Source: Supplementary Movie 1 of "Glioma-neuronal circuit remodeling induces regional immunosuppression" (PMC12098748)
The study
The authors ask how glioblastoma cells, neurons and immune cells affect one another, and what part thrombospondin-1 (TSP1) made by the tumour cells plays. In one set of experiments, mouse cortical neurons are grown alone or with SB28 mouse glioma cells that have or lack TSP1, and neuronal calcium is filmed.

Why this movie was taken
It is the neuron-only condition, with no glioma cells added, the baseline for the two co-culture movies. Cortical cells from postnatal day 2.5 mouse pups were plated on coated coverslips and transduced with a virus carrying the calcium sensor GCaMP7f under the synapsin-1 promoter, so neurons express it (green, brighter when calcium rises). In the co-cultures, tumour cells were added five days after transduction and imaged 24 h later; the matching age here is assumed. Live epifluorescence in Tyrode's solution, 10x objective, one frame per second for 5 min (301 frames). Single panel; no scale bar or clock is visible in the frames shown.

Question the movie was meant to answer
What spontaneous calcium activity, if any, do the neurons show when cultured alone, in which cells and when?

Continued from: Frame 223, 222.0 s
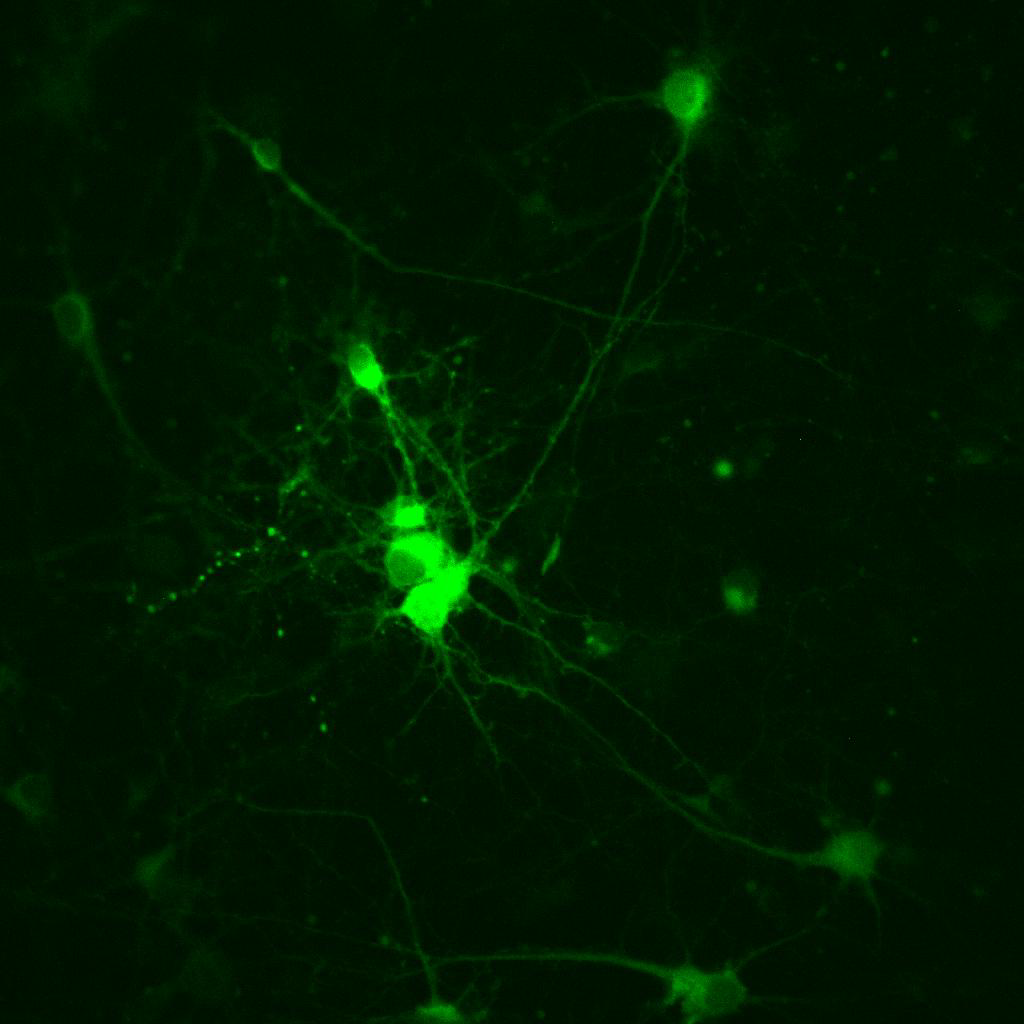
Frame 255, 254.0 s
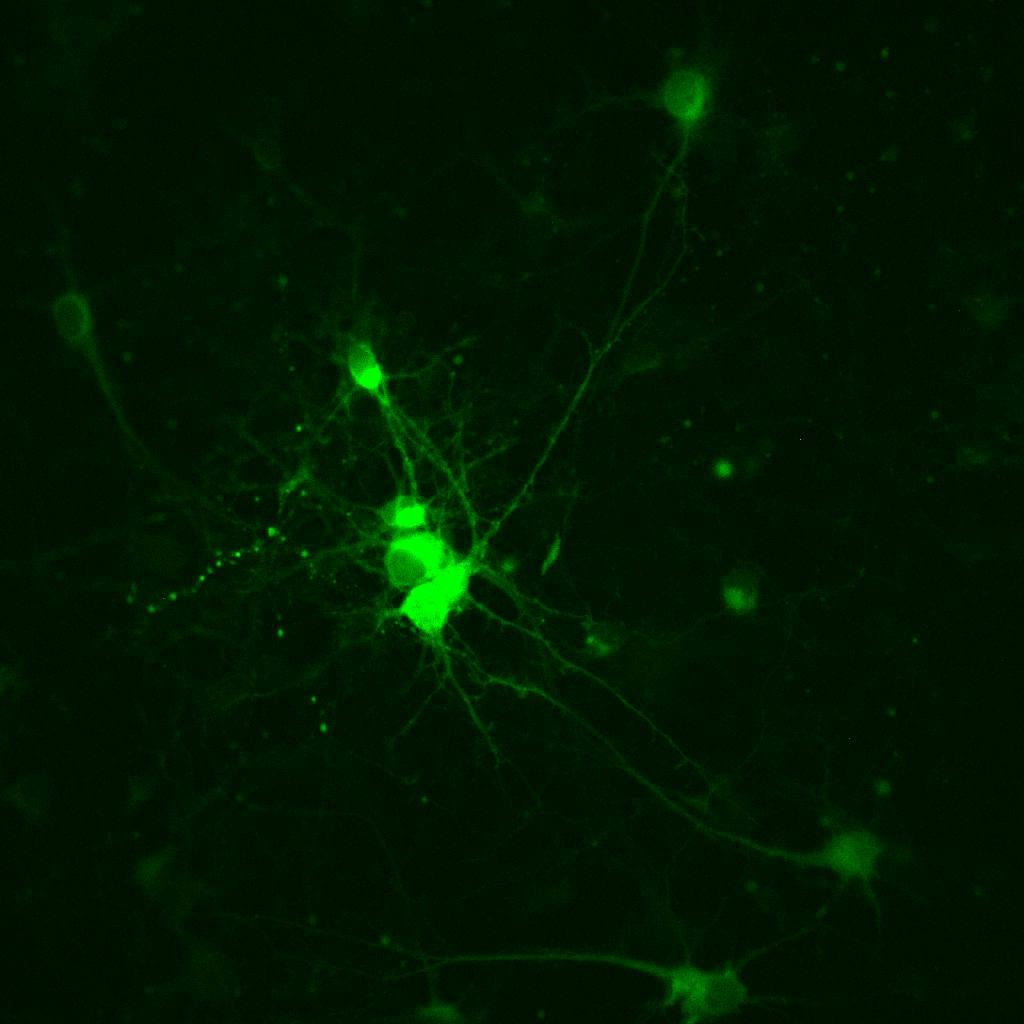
The neurons clear the calcium from the sixth shared burst and stay quiet as a group, with no seventh burst up to 254 s. The upper-left neuron's long process is nearly invisible by 227 s and its soma is close to rest by about 231–233 s. It took longer to reach rest than after the fifth burst because it rose about twice as high; the half-decay, about 3 s, is the same. The neuron above the cluster again dims gradually over its nucleus, which it had hardly filled in the fifth. Both show that the sixth burst brought in more calcium.

At 239 s the far upper neuron rises alone by about a quarter, along its soma and main dendrite, and no shared burst follows. This is the third such solo event in this cell, so it is spontaneously active between bursts yet usually fails to recruit the others.

The network has now been silent as a group for about 33 s, roughly twice the 17 s gap after the fifth. This fits a longer refractory period after a stronger burst, through synaptic depression or slow potassium current, but chance timing could give the same result. The star-shaped corner cell ended its plateau by about 228 s and is dark at 254 s.

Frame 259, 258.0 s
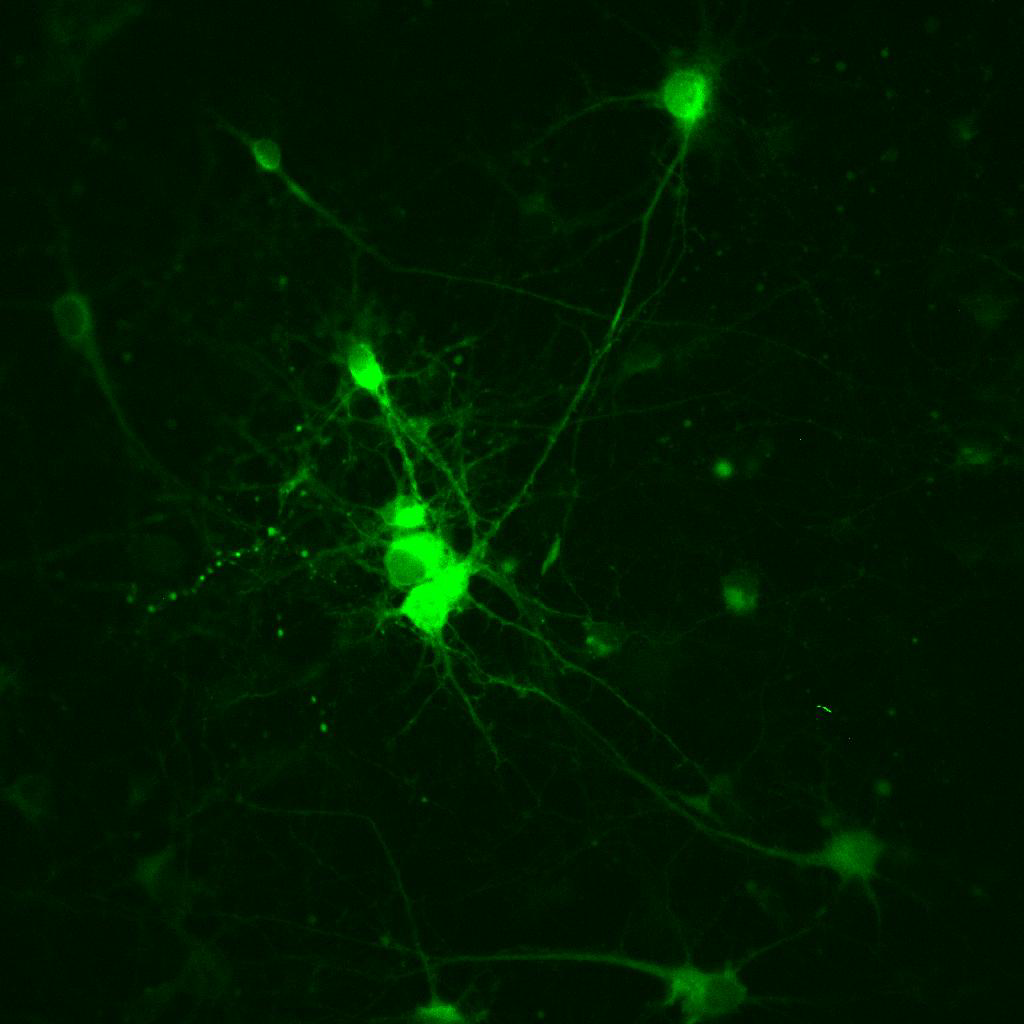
The neurons fire a seventh shared burst between 254 and 255 s, about 34 s after the sixth, and it is again large, over about half the field. Calcium jumps in the far upper and lower-left-edge neurons, in the right-edge neuron and in the dendrites around the cluster, while the lower-right neuron rises only slightly. Recruitment is spread over two frames: the bottom-edge neuron has little more than half of its rise at 255 s and peaks at 256 s, and the upper-left neuron has under a third at 255 s and peaks at 256–257 s, when the far upper neuron's fine dendrites are already fading. The upper-left process lags as well, so slow filling of the soma alone cannot explain the delay. Both cells were probably recruited later or kept spiking longer.

The star-shaped corner cell is dark before and barely rises; what flashes beside it is a separate, thick out-of-focus process. Its plateaus are therefore not needed to start a burst.

By 258 s most fine dendrites have dimmed, with somata still raised. One short stretch of the far upper neuron's main dendrite, where the upper-left neuron's probable axon crosses it, stays much brighter than the dendrite on either side, a sign of local calcium that outlasts the spikes.

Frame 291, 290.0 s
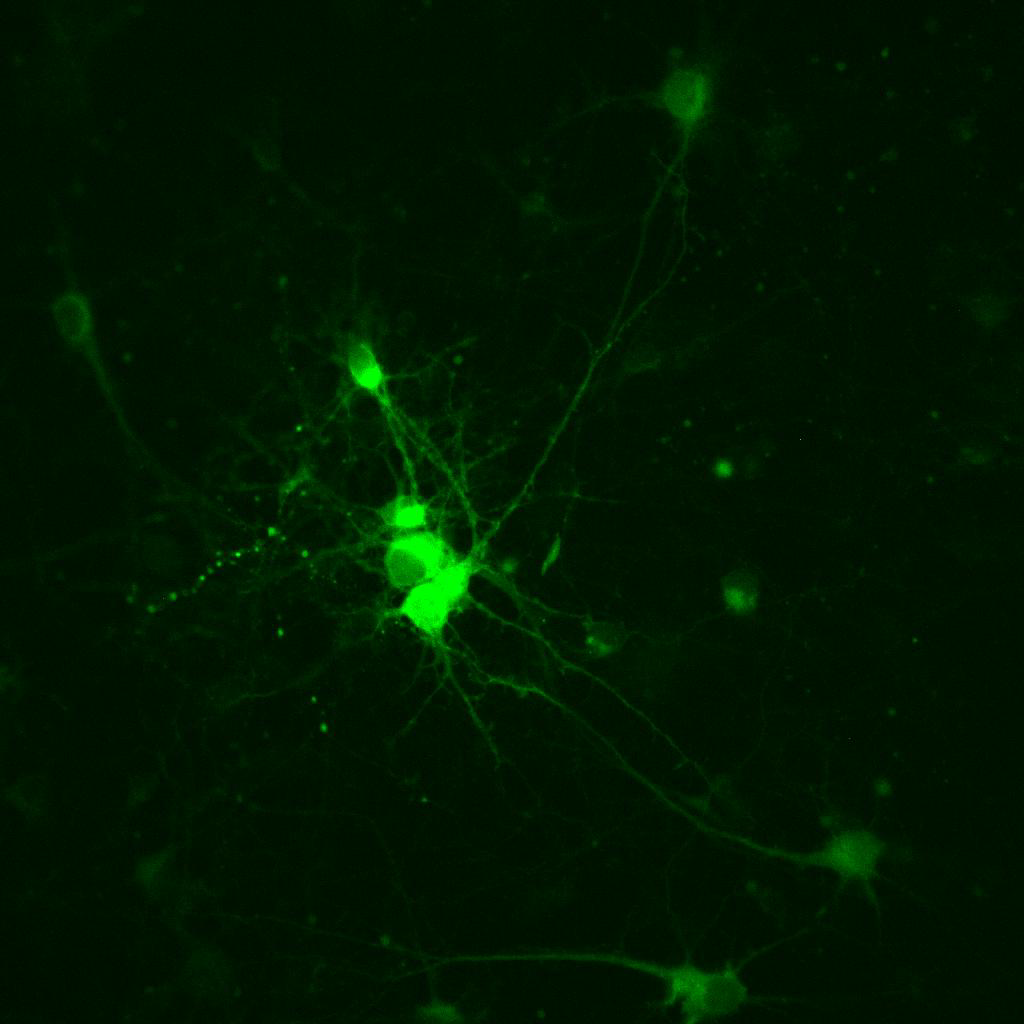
The neurons clear the calcium from the seventh shared burst and stay quiet as a group, with no eighth burst up to 290 s. The upper-left neuron and its long process are fading by 263 s and near rest by about 268 s, so its late peak did not turn into prolonged activity. The far upper and bottom-edge neurons also fade, while the lower-right neuron and round cell bodies hold steady. The neuron above the cluster again loses signal over its nucleus more slowly, until about 270 s.

One short stretch of the far upper neuron's main dendrite does not recover with the rest. Where the upper-left neuron's probable axon crosses it, GCaMP7f stays at about twice its resting level from roughly 266 to 284 s, then drops within about 3 s to near rest by 288 s. A confined, steady calcium rise lasting some 30 s since the burst, ended abruptly, could come from local store release or a lasting local channel opening; a bright organelle lodged there is also possible. It followed none of the earlier bursts.

The star-shaped corner cell has its sixth plateau, about 276–287 s, with no burst during it. About 35 s have passed since the seventh burst began, close to the preceding 34 s gap.

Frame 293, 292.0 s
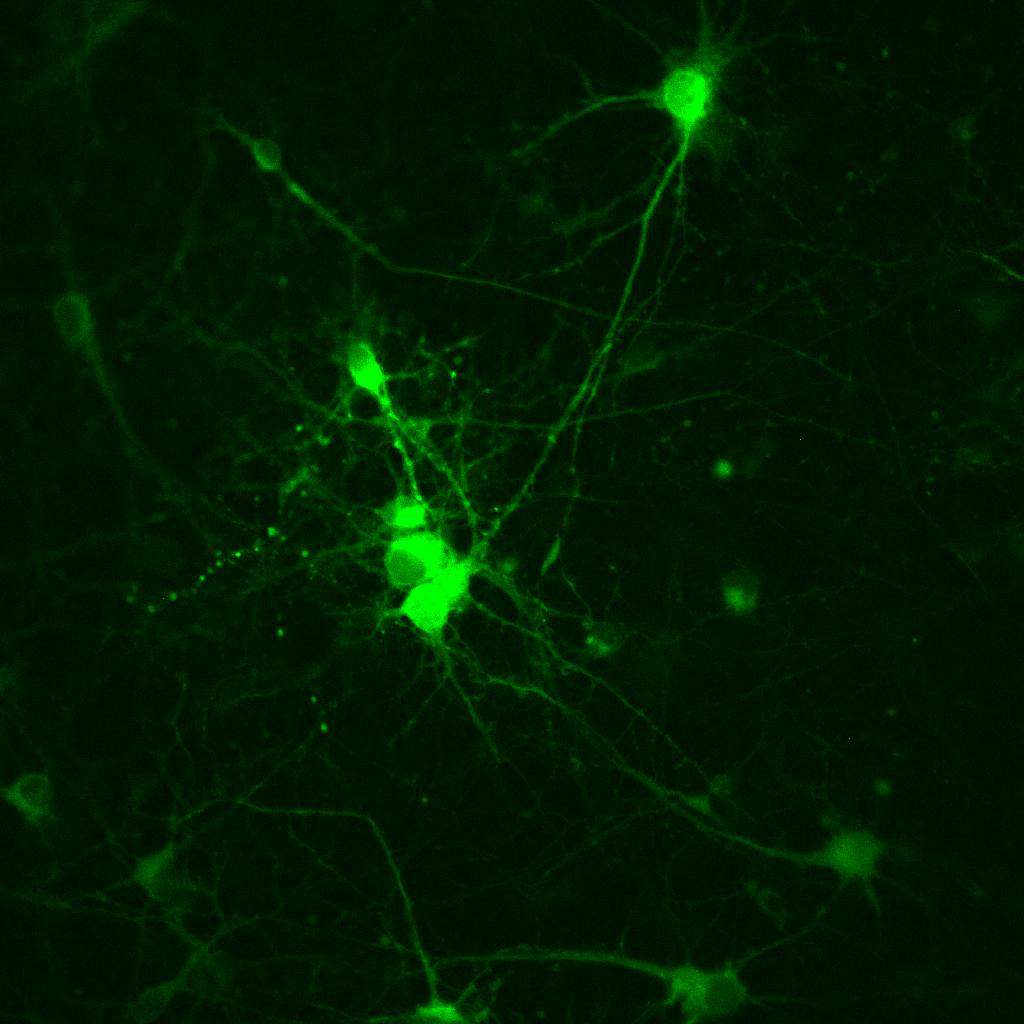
The neurons fire an eighth shared burst, about 36–37 s after the seventh, and this time the recruitment is visibly spread over two frames. At 291 s calcium rises to about a quarter of its eventual peak in the far upper neuron's soma and dendrites and to nearly half in the lower-left-edge neuron, with smaller early rises in the bottom-edge neuron and the dendrites of the neuron above the cluster. The upper-left neuron stays near rest. By 292 s it jumps in all of them. The lower-right neuron and most round cell bodies change little.

The far upper and lower-left-edge neurons also led in the second burst, and the lower-left-edge neuron was early in the first. The upper-left neuron followed in the second, seventh and eighth, but in the weak fifth it was the strongest responder from the first frame, so following is a tendency rather than a fixed place. Early spiking may build through recurrent excitation until it recruits the rest. The starter could still be unlabelled or out of view.

Gaps from 17 to 58 s show recurrent but irregular network activity without glioma cells.

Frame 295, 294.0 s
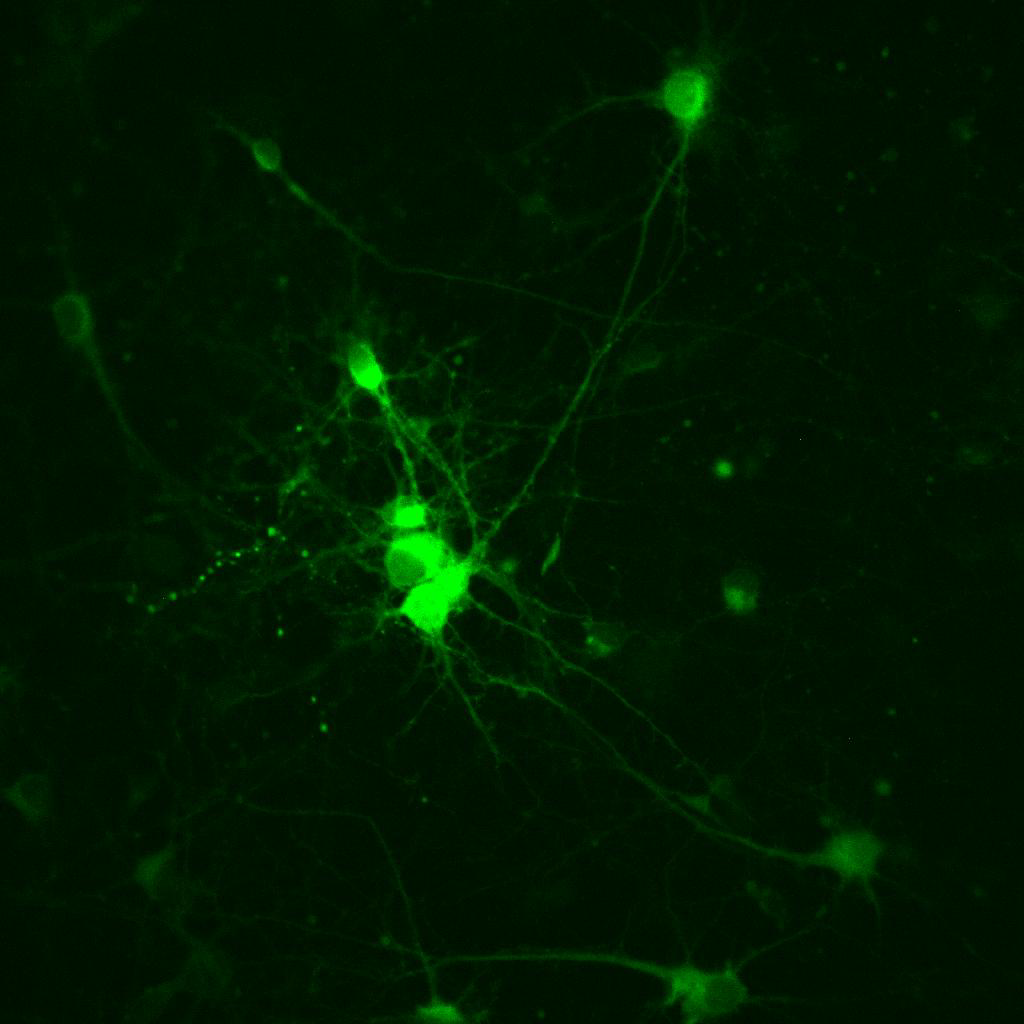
The neurons have stopped the eighth burst and are clearing its calcium, at clearly different rates from cell to cell. GCaMP7f in the far upper neuron's dendrites and in the fine neurites across the field drops by half or more by 293 s and further by 294 s. That neuron's soma dims more slowly, as expected if thin processes clear faster. The lower-right neuron and most round cell bodies change little.

The lower-left-edge neuron's soma is down to half of its rise by 293 s and to about a quarter by 294 s, a half-decay of about 1 s that has been typical of it in every burst. The upper-left, far upper and bottom-edge somata take about 2–3 s. The upper-left neuron is therefore ordinary among these cells, and the lower-left-edge neuron is the quick one. Compartment size separates dendrite from soma but does not readily explain this difference between somata; the lower-left-edge neuron may fire a shorter burst, buffer less calcium or extrude it faster. The neuron above the cluster remains filled, matching its slow recovery after most bursts.

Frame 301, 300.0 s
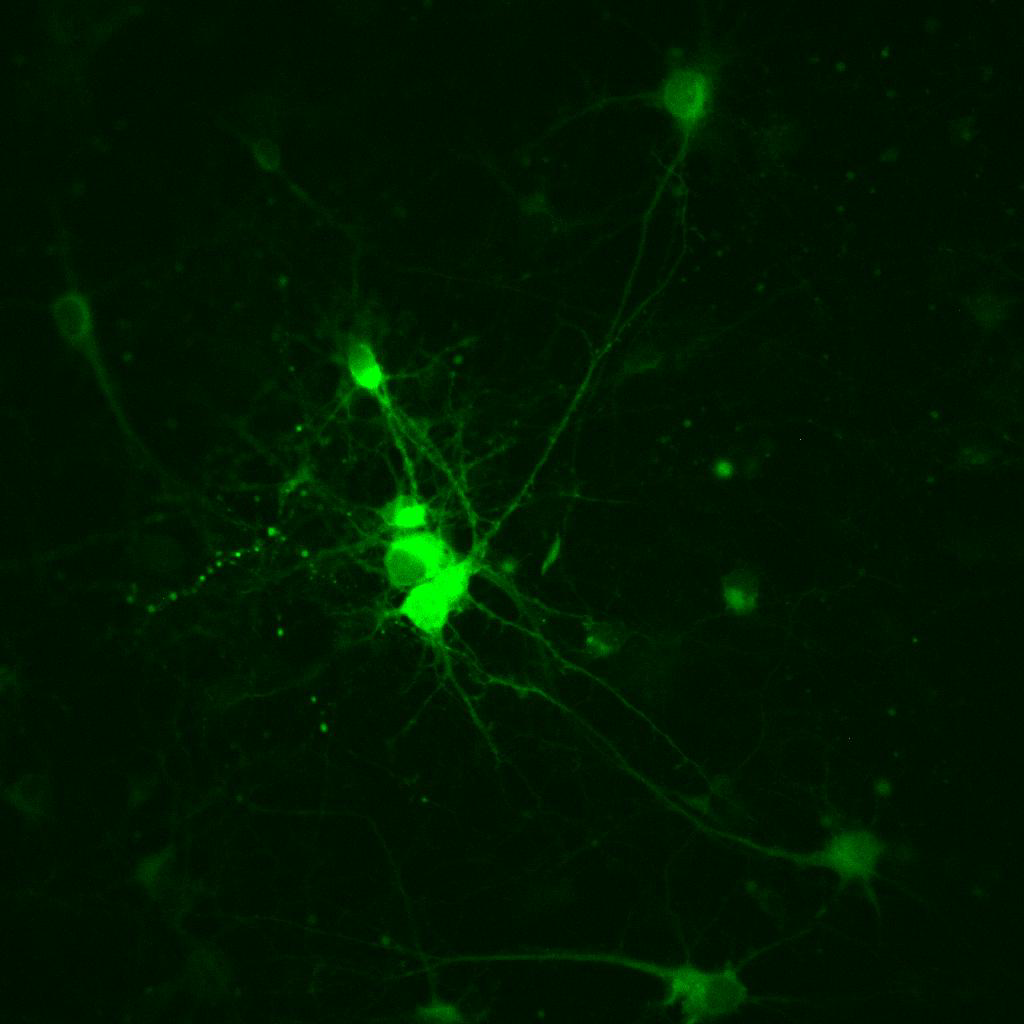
The neurons clear the eighth burst's calcium and end the recording without a ninth. In the upper-left neuron, the far stretch of the long process is almost lost by 297 s, and the soma keeps only about a fifth of its rise at 300 s, with no sign of renewed firing. The far upper neuron's soma also dims, and the neuron above the cluster loses signal mainly over its nucleus, as before, while the lower-right neuron and round cell bodies stay nearly steady. The lower-left-edge neuron, which falls fastest at first, keeps only a faint tail, so its recovery has a quick and a slow part.

Without glioma cells, this field produced eight shared bursts in 300 s at irregular 17–58 s gaps, one of them only a small partial burst, plus solo events in individual neurons and slow plateaus in a star-shaped cell. Recurrent synapses probably coordinate the shared bursts, though blockers would be needed to test that. Any tumour effect must therefore be judged against this active baseline, across more than one field.

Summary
Cultured cortical neurons regrow dendrites and axons and form a network that fires intermittently without glioma cells. Spiking lets calcium into each cell, where GCaMP7f reports it, and pumps and exchangers then remove it. Eight shared bursts began at about 18–19, 76–77, 113–114, 152–153, 203–204, 220–221, 254–255 and 291–292 s, with irregular gaps of about 17–58 s. Six lit nearly half the field; the sixth reached about a quarter, and the fifth, a partial burst, about a twentieth. The far upper and upper-left neurons rose each time; the lower-left-edge, bottom-edge and right-edge neurons varied in strength or dropped out. Most rises fitted within one or two frames. Fine dendrites lost half their signal in about 1 s, most somata in about 2–3.5 s, and the lower-left-edge soma in about 1 s. Recurrent excitatory synapses probably spread each burst, and synaptic depression or slow potassium current probably delays the next, but neither was measured. Single neurons also fired alone: the far upper neuron at 5, 102–103 and 239 s, and the right-edge neuron at 62 s and, for longer, from 121 s. A star-shaped, out-of-focus cell near the upper-left corner made six slow plateaus of about 10–12 s (from about 27, 66, 110, 177, 213 and 276 s), on its own timing, probably a glial cell. The lower-right neuron changed by no more than about a tenth; round cell bodies mostly changed little, with occasional rises up to about a quarter.

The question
The neurons show spontaneous, repeated calcium bursts shared by a subset of cells, plus solo events. The movie answers this clearly for the visible responders and their timing to about a second. The 77 and 255 s frames show the widest recruitment, against rest at 194 and 254 s; the pairs 18–19, 152–153 and 203–204 s show onsets best. The answer is partial for other cells: the bright cluster somata saturate, and single spikes may be missed at one frame per second. Whether synapses cause the coordination, and whether glioma cells or TSP1 alter it, cannot be judged from this one field.

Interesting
1. The far upper and lower-left-edge neurons rose before the upper-left neuron in the second and eighth bursts, and the lower-left-edge neuron was also early in the first. The upper-left and bottom-edge neurons peaked late in the seventh. Yet the far upper neuron fired alone three times without starting a burst, and the upper-left neuron dominated the fifth. Recruitment order is probably a tendency, with confidence moderate to low at this sampling rate. Imaging at 50–100 Hz, then stimulating or silencing the early cells, would test it.

2. After the seventh burst, a short stretch of the far upper neuron's main dendrite, where the upper-left neuron's probable axon crosses it, stayed at about twice its resting signal until about 284 s and then dropped sharply. No other burst left this. Local store release or lasting local calcium entry could explain it, as could a lodged bright organelle. The event is clear; its cause is not. Faster, higher-magnification imaging with store and NMDA receptor blockers would separate these.

3. The weak fifth burst preceded the shortest gap, 17 s. The upper-left soma cleared at its usual rate, halving in about 3 s after every burst, so a small burst left less calcium without faster clearance. A link between burst size and the next gap is possible but rests mainly on this one case: without it, the remaining six pairs show only a weak trend. Long recordings correlating burst size with the next gap, with potassium-channel blockers, would test it.

